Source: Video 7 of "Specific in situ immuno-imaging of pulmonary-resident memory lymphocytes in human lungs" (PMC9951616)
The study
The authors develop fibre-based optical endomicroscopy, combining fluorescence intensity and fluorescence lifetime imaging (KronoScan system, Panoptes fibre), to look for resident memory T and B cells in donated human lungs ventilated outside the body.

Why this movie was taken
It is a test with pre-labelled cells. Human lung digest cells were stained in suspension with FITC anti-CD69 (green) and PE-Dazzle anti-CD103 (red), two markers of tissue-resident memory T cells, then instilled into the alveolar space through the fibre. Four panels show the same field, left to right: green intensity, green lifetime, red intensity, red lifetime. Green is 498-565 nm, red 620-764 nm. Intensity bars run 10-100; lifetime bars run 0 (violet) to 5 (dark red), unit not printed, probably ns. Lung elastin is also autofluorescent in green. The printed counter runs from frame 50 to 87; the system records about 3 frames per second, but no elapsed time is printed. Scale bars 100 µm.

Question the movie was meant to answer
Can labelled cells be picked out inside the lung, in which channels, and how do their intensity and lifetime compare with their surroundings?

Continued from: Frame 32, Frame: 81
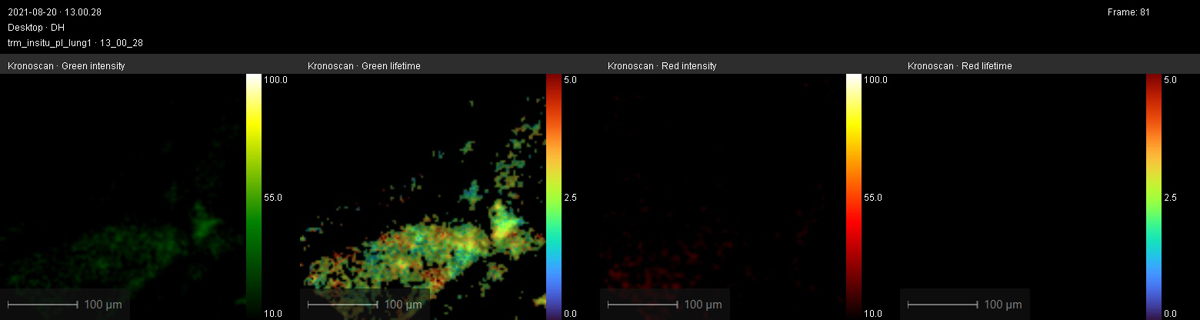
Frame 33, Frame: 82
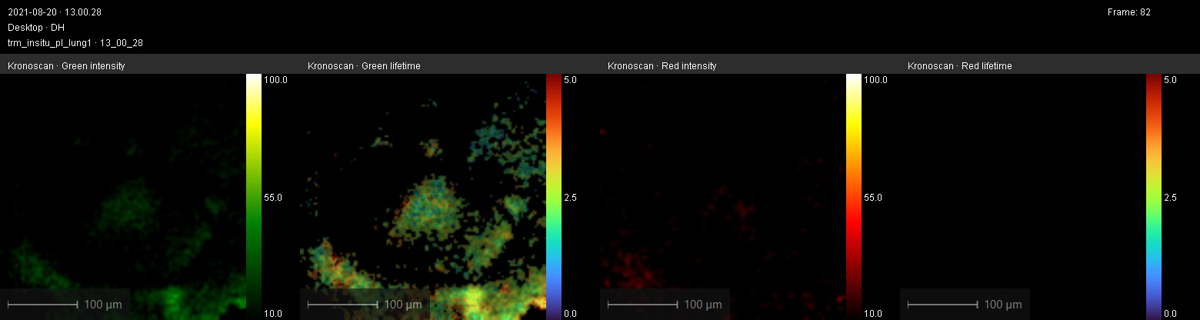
The lung has slid across the fibre tip again without losing contact. Within about a third of a second the broad sheet gives way to separate pieces of tissue and a brighter strip at the field's lower edge. The sheet may have moved down into that strip, but nothing matches well enough to track, and tearing is not implied.

A dim, rounded patch about 80 to 100 µm across now sits in the dark space above the strip. It reads mostly about 2 to 2.5, near the earlier candidate cell, but it is far too large for one lymphocyte. Out-of-focus alveolar wall seen face-on fits best; a cluster of instilled cells is less likely. Brighter tissue in the strip reads about 2.5 to 3 and is probably elastin-rich. A nearby 35 µm patch reads about 2 to 2.5, too faint to call a CD69-labelled cell.

Faint CD103-channel specks overlap the rounded patch without a measurable lifetime, so double labelling is unsupported. The stronger haze stays near its previous place despite the slide, so fibre background may contribute more than I suggested.

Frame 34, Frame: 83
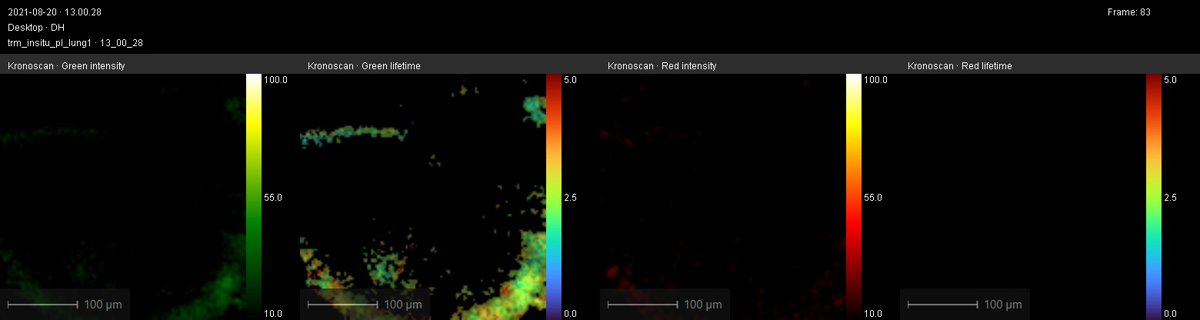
The lung has slid or tilted against the fibre tip again, keeping only edge contact. A dark airspace roughly 200 µm across replaces the rounded patch and neighbouring fragments within about a third of a second. The remaining tissue borders this gap, so it could be one alveolus or an obliquely viewed duct, though inflation cannot be separated from a focus change.

A thin strip, about 150 by 15 µm, now lies on the far side. It could be a septum seen edge-on, but its alignment with the scan direction also fits tissue caught for only a few lines during motion. Its lifetime is mixed, about 1.9 to 2.5, as short as the earlier candidate cell at many points although no cell stands out along it. The brightest wall, at the lower edge, reads about 2.3 to 2.7, fitting elastin.

The rounded patch cannot be followed, so its identity stays open. The CD103-channel haze weakens but persists near its old place without a lifetime, consistent with tissue autofluorescence plus fibre background rather than double-labelled cells.

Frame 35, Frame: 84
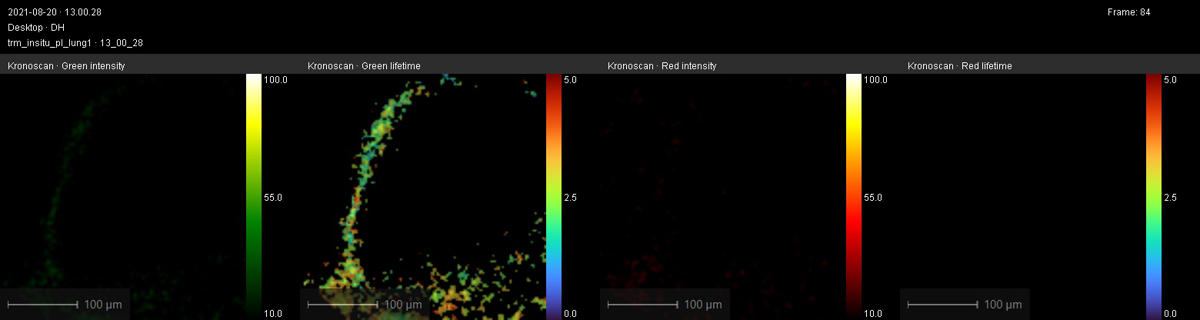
The lung has slid or tilted across the fibre tip again, now bringing one thin, curved wall into focus beside a large airspace. The wall arcs continuously for about 300 µm at roughly 20 µm thick, which fits an alveolar septum or duct wall seen edge-on. It crosses most of the scan lines, so a brief scanning artefact is unlikely, though motion could still bend its curve. The dark space it borders is about 250 µm across: a large alveolus or, perhaps more likely, an alveolar duct. Inflation could widen it, but the previous strip and bright lower wall have gone, so these are probably different walls or a different focal plane.

The septum is very dim in the FITC channel and reads about 2 to 3, typical of earlier wall. No compact bright spot interrupts it, so no CD69-labelled cell is evident. Faint CD103-channel specks persist mainly near their old place without a lifetime, again favouring fibre background and autofluorescence.

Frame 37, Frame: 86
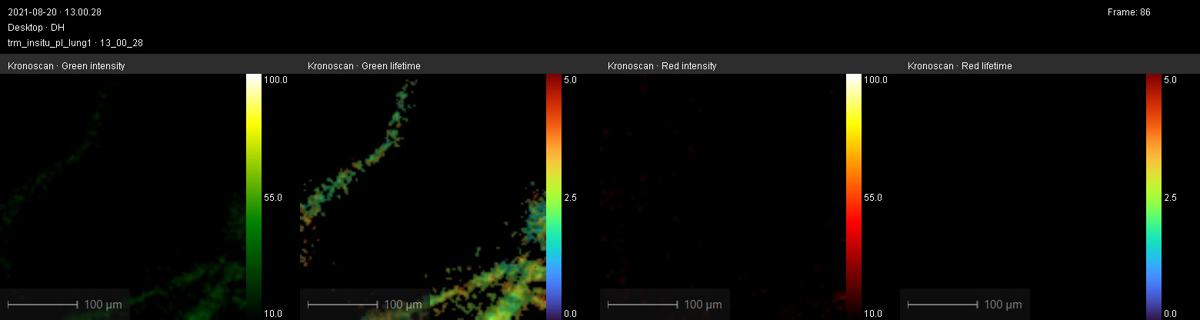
The lung stays against the fibre while its walls tilt or slide past it. First the thin septum shifts slightly and dims as a broad tissue band, about 190 by 85 µm, comes into focus at its base; about a third of a second later, most of that band is lost. A thin wall still borders the airspace but runs obliquely, so it may be the same septum deformed by motion, or another one. Ventilation or fibre movement could produce either.

The band reads mostly 2.4 to 2.9, with a longer-lifetime margin, and leaves a strand about 150 µm long at 2.3 to 2.8, which fits elastin-rich wall. The thin wall and a dim patch at the field edge read nearer 2, so lifetime alone does not identify labelled cells. No compact bright cell stands out.

The CD103-channel haze spread along the whole band, well beyond its usual place, and largely faded with it. This tissue therefore probably adds autofluorescence of its own to the background that recurs in one part of the field; no red lifetime supports labelling.

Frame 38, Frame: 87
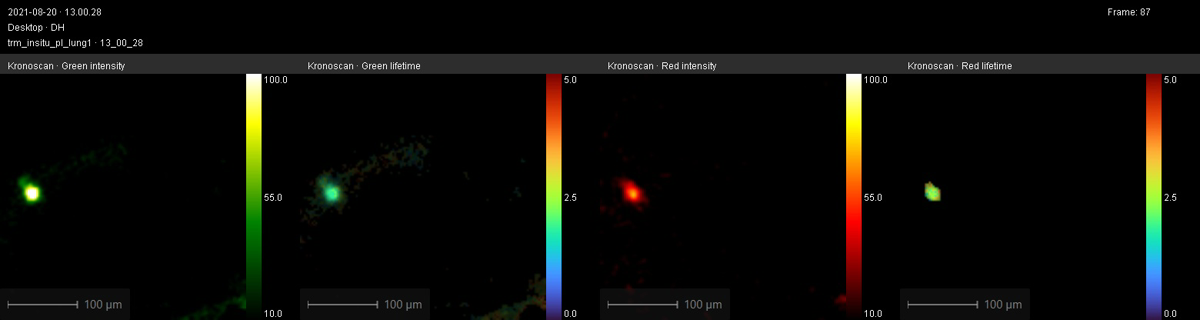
The lung slides across the fibre tip once more, and within about a third of a second the wall beside the airspace carries a second convincing candidate for an instilled cell. Its arrival is far too fast for crawling, so ventilation or fibre movement probably brought it into view. The cell overlaps the dim, shifted wall, suggesting that it rests on or sticks to it, though one frame cannot show attachment.

The compact core is roughly 23 µm across, large for a lymphocyte; saturation, defocus, a macrophage or a small clump could explain this. A fainter lobe beside it emits in both channels and could be motion smear or a neighbouring cell.

The cell repeats the first candidate's signature: saturated FITC intensity, a FITC-channel lifetime near 1.9, a strong CD103-channel peak and a red lifetime around 2.3 to 2.9. On a plate, stained digest cells bright in both channels read somewhat shorter, about 1.6 to 1.9 for FITC and 1.8 to 2.3 in the CD103 channel, so label fits reasonably; crowded FITC on antibodies can self-quench, which may shorten its lifetime. CD69 and CD103 double labelling fits well. Spillover is unlikely, because FITC-bright CD69-labelled cells in the companion recording almost lack a CD103-channel peak, but an autofluorescent macrophage or nonspecific binding remains possible. It could even be the same cell returning. Brightness in both channels identifies it better than FITC lifetime alone, because thin wall also reads near 2.

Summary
In a ventilated donor lung, resident memory T cells are normally retained partly because CD69 blocks S1PR1-guided exit, while CD103 with β7 integrin binds epithelial E-cadherin. Here pre-stained digest cells lie among alveolar walls whose elastin glows in the FITC channel. The fibre sees little tissue at frame 50. From frame 53, septa and elastin-like strands slide past, mostly with lifetimes of 2.3 to 2.9. After a gap of about a second, frame 64 brings the first convincing candidate cell, which stays at the end of its neighbouring wall until both vanish at frame 69. Wall returns briefly at frame 73 with a short-lifetime spot that is also relatively bright in the CD103 channel but has no red lifetime, then from frame 78 with changing walls and airspaces but no clear cell until frame 87, when a second candidate appears for one frame; from frame 88 the field is empty. The whole sequence lasts about 13 seconds, so these jumps reflect ventilation, fibre movement or both, rather than migration or remodelling. CD69- or CD103-dependent retention was not tested.

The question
Partly. Frames 64 to 68 and 87 show that probable labelled cells can be picked out: they are compact, at or near the top of the FITC scale and bright in the CD103 channel, where wall is faint. Their FITC-channel lifetime is 1.9 to 2.2, against mostly 2.4 to 2.8 for the wall beside the first cell, but thin wall also reads near 2 (frame 86). Only the candidates give a measurable red lifetime, about 2.1 to 2.6, though this partly reflects having enough photons. Companion recordings help. FITC-bright CD69-labelled cells in the lung show almost no CD103-channel peak, which argues against spillover, and lung tissue bright enough to give a red lifetime reads longer, about 3.2 to 3.9. Brightness in both channels is therefore the best discriminator, with lifetime supporting it. Without matched unstained or single-stain digest controls, CD69/CD103 double labelling is not proven, and even double labelling would not prove a T cell, because resident NK cells of the human lung can carry both markers (PMC6710242).

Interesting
First, the candidate stayed at one end of the wall through frames 65 to 68, drifting sideways and reversing with it, while the wall tilted and its middle moved the opposite way to the cell. The cell may adhere to epithelium there, or be pressed between tissue and fibre; I am fairly sure of the shared sideways motion, but unsure of adhesion. Blocking CD103 or E-cadherin and gently flushing the airspace would test it, with beads to control for passive trapping.

Second, both candidates measure roughly 20 µm, large for lymphocytes. CD69-labelled cells in the companion recording appear about 8 to 15 µm wide, so ordinary system blur is not enough; defocus, saturation, a clump or a macrophage (about 18 µm in humans, PMC1459188) remain. Confidence in any identity is low. Instilling sorted CD3-positive T cells, NK cells and macrophages separately, with matching stained and unstained samples, would compare their signatures.

Third, long FITC-channel lifetimes, about 3 or more, and CD103-channel haze recur in one part of the field over different walls, and the companion recording shows a similar lifetime bias. I am fairly confident that fibre or optical background contributes, so these values should not be read as pigment or blood. Real tissue differences remain likely elsewhere: thin walls sometimes read near 2, bright elastin-like strands nearer 2.8, and the band at frame 85 carried haze beyond the usual place. Subtracting a background measured with the fibre in air, moving the same tissue across the field, and then staining it for elastin, collagen and macrophages would separate the two.

